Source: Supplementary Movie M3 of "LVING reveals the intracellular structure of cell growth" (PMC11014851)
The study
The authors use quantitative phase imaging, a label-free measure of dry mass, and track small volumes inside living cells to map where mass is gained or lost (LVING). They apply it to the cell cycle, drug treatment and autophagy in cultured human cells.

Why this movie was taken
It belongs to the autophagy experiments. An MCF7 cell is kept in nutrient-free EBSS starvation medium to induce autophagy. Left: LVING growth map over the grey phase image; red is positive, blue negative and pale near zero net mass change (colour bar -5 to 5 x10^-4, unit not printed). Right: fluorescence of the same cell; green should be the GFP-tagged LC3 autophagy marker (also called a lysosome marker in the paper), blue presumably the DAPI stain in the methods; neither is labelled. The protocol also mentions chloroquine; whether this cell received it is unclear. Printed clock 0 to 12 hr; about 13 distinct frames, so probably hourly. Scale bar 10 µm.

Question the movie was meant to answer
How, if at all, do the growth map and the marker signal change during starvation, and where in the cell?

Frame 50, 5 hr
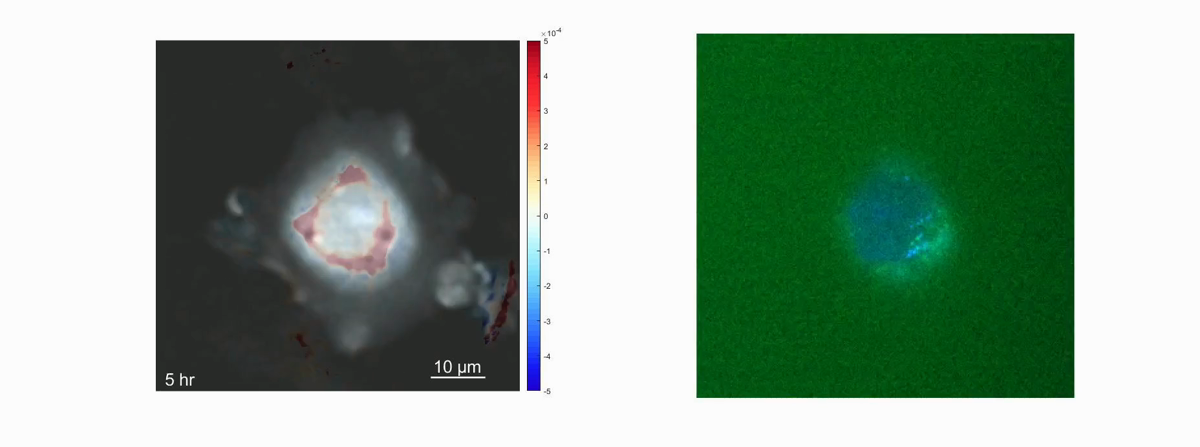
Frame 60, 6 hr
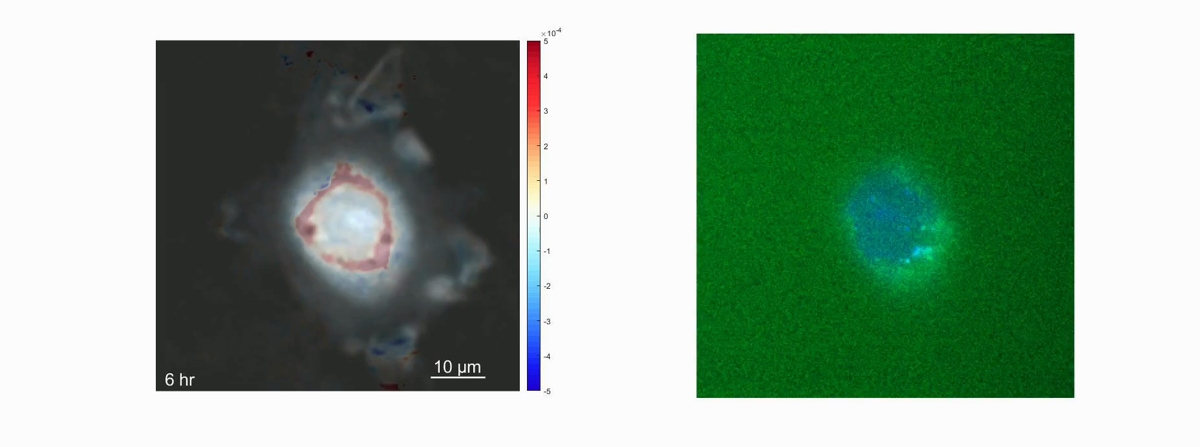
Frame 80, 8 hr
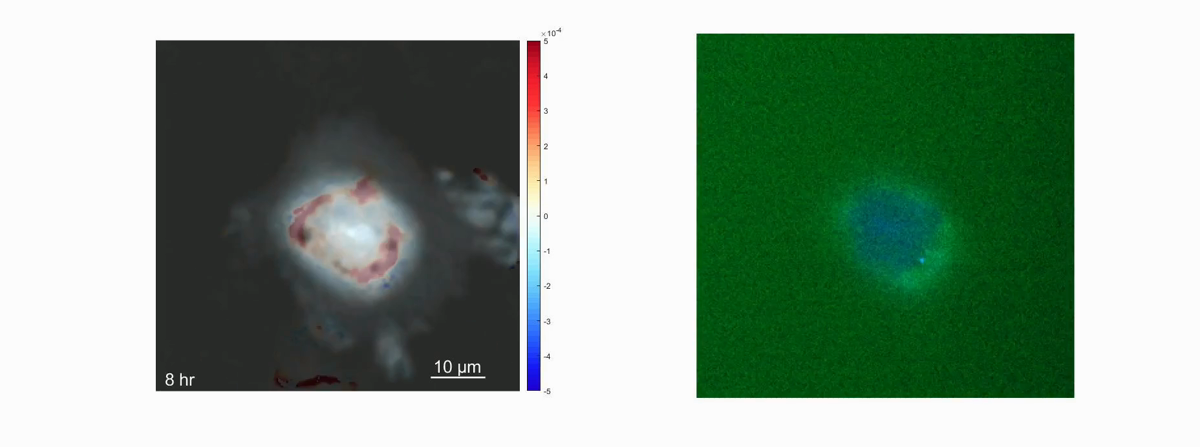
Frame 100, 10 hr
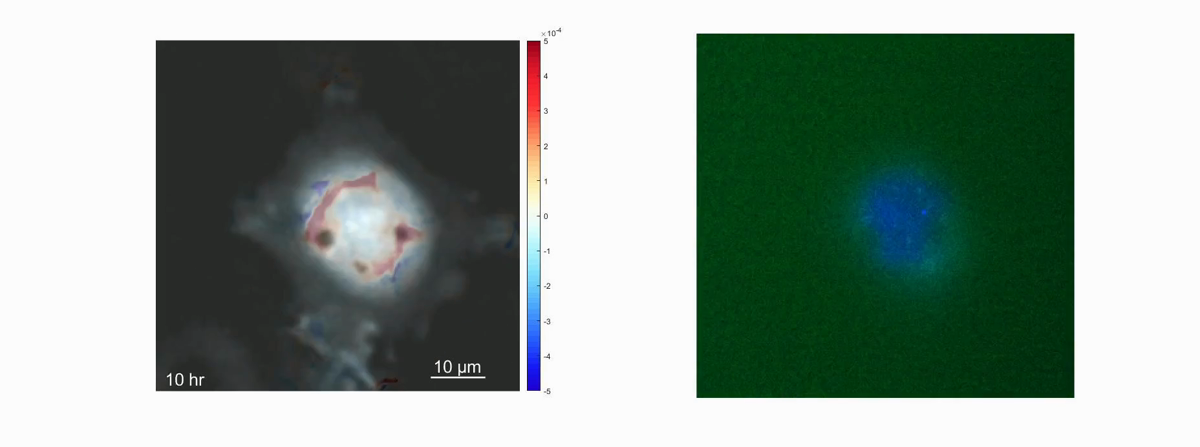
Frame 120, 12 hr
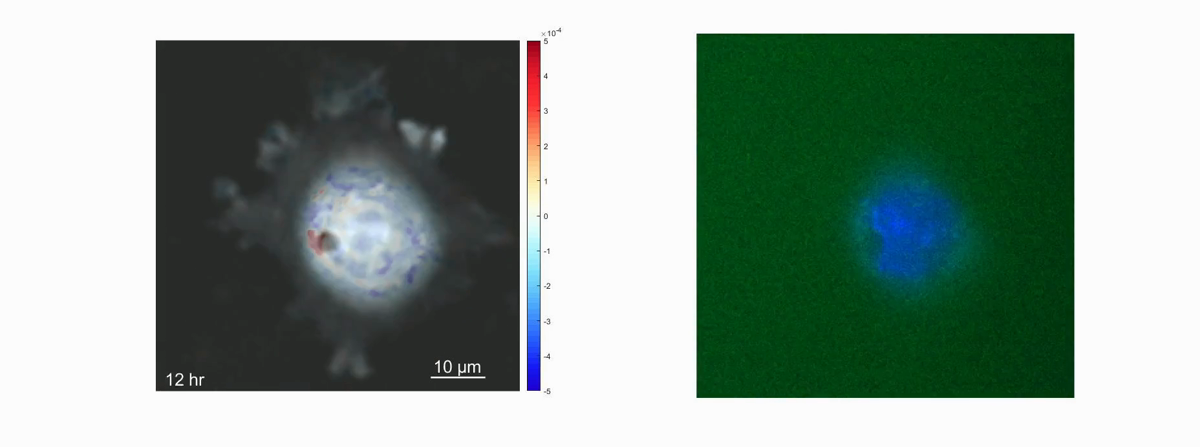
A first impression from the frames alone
An enlarging mass-poor vacuole matches a deepening notch in the nucleus. Seen: a small low-phase spot on the far flank darkens and grows from about 2 µm at 5 hr to about 3.5 µm at 12 hr (sizes from the notes). The nuclear stain has a dip there at 10 hr and a sharp notch at 11-12 hr. The close-ups suggest a shallow dent at the same relative position as early as 7-9 hr, so the dent may deepen along with the vacuole. Known: chloroquine-swollen lysosomes and macropinosomes can be large, watery and perinuclear. Inference: a swelling compartment deforms the nuclear envelope during starvation. The background does not mention vacuoles or nuclear deformation, and the match holds across two independent contrasts.

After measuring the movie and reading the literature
Growing watery vacuole sits at nuclear dent
In one starved human cell, a watery compartment beside the nucleus grew over about seven hours while a dent up to about 2 micrometres deep appeared at the same place in the nuclear stain, but whether the compartment made the dent is untested.

What failed comes first. Whether the vacuole causes the dent cannot be settled: one cell, one convincing vacuole, hourly images, no depth, no labels for lamin or lysosome. The only causal check available went against it: vacuole size and dent depth rise together over 5-12 h (Spearman 0.76-0.81), but the link vanishes once the time trend is removed, and hour-to-hour changes run opposite if anything.

What is seen stands. On the flank away from the bright puncta, a mass-poor spot appears at 3-5 h and becomes a sharp hole about 3 µm across by 10-12 h. The nuclear stain there is smooth at 0-3 h and indented by 1.2 µm at 10 h and about 2 µm at 11-12 h. Stain at the vacuole is normal at 5-6 h and below the rest of the rim from 7 h, reaching z -5.5 at 12 h. Correcting for a plausible 0.9 µm camera offset weakens hours 8-9 but strengthens 10-12. At 7-9 h other edges are equally concave, so the early dent is only suggestive. The image is if anything softer when the dent is deepest, so focus is a poor explanation.

The best reading is a water-filled vacuole lying in a real recess of the nucleus. Swelling against the nucleus is one route; movement of vacuole or nucleus into a fold is another, and the vacuole does move inward at 9-11 h. The second, right-hand vacuole does not give a consistent stain loss. Its facing concavity shrinks when that vacuole is lost at 12 h, but that edge was irregular before. Content and identity are inferred; the left vacuole has no excess LC3. Chloroquine came before starvation in the LC3 protocol, so weak-base vacuolation is an ordinary source.

None of 3 other movies repeats it; the other starved cell has small dark spots but no notch in the hours enlarged.

The paper's text does not discuss it, but Fig S9e-f prints what appears to be this cell at 11 h, hole and notch included, under an RPE title though M3 is labelled MCF7. The nearest opened paper already shows a perinuclear vacuole indenting the nucleus, and lipid droplets do the same. What is left is a single live example under starvation: a new case of a known kind, of modest interest.

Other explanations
1. Independent or earlier nuclear fold, or relative movement, with the vacuole settling into it (about 35%). For: concavities of 1-2 µm occur elsewhere at 7-9 h; vacuole shifts inward at 9-11 h; no detrended coupling. Against: no dent at 0-3 h; the vacuole is visible first.
2. Projection or refraction by a low-index sphere (about 12%). For: widefield, no z. Against: sharp-shouldered stain loss at 11-12 h.
3. Focus change explaining the deepening (about 8%). For: sharpness varies by hour. Against: index is lower at 10-12 h (0.007-0.008) than at 5-9 h (0.011-0.016) while the dent is deeper; puncta also drive this index.
4. Registration error or coincidence (about 5%). For: panels are from separate cameras and offset about 0.9 µm; 8-9 h weakens when shifted. Against: 10-12 h strengthens.
5. Nuclear shrinkage or a failing cell as contributor, not excluded: area 226 µm2 at 5 h, 176-190 at 10-12 h.
6. Lipid droplet or intranuclear vacuole: unlikely; mass-poor, and notch opens outward.
(2-4 overlap with each other and sum with the rest only roughly.)

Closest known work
Nearest: PMC7917763 (opened passages). Plant extract plus light gives a large perinuclear vacuole with a nuclear indentation at the junction by lamin A/C stain. Same: vacuole in a nuclear dent in human cells. Differs: toxin plus light, endpoint stain. Left as new: a live hourly record by dry mass and nuclear stain in one starved cell, no more.
PMC10120019 (opened): lipid droplets indent hepatocyte nuclei (1-5 µm radii) and act as mechanical stressors. Differs: dense droplets, many cells.
PMC11599563 (opened): watery, low-protein vacuoles over 2 µm grow over hours in HeLa/3T3, LAMP-1 positive, LC3 negative; starvation and weak bases listed among vacuole causes. Differs: hypotonic or low-ion medium; no nuclear dent in the passages read.
PMC10803372 (opened, searched for nuclear terms, no match): PIKfyve-block vacuoles.
PMC13500832 (abstract only): nutrient stress plus PI3K inhibitor, macropinosome vacuoles.
PMC7563411 (abstract only): entotic vacuole with crescent host nucleus; there it holds a cell.

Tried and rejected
Causal coupling after detrending: failed. Right vacuole as replicate: failed at 9-11 h (z +0.9 to +2.0). Single-threshold hull concavity missed the 8 h dent; replaced by four thresholds. Sizing by half-depth area gave no steady growth; Gaussian FWHM did. LC3 coat on the left vacuole: none. Whole-cell correlation as registration may be biased by lopsided cytoplasm, so used as a bound. M4 as repeat: none. Literature searches for a starvation-linked vacuole denting the nucleus in live cells: nothing closer than PMC7917763.

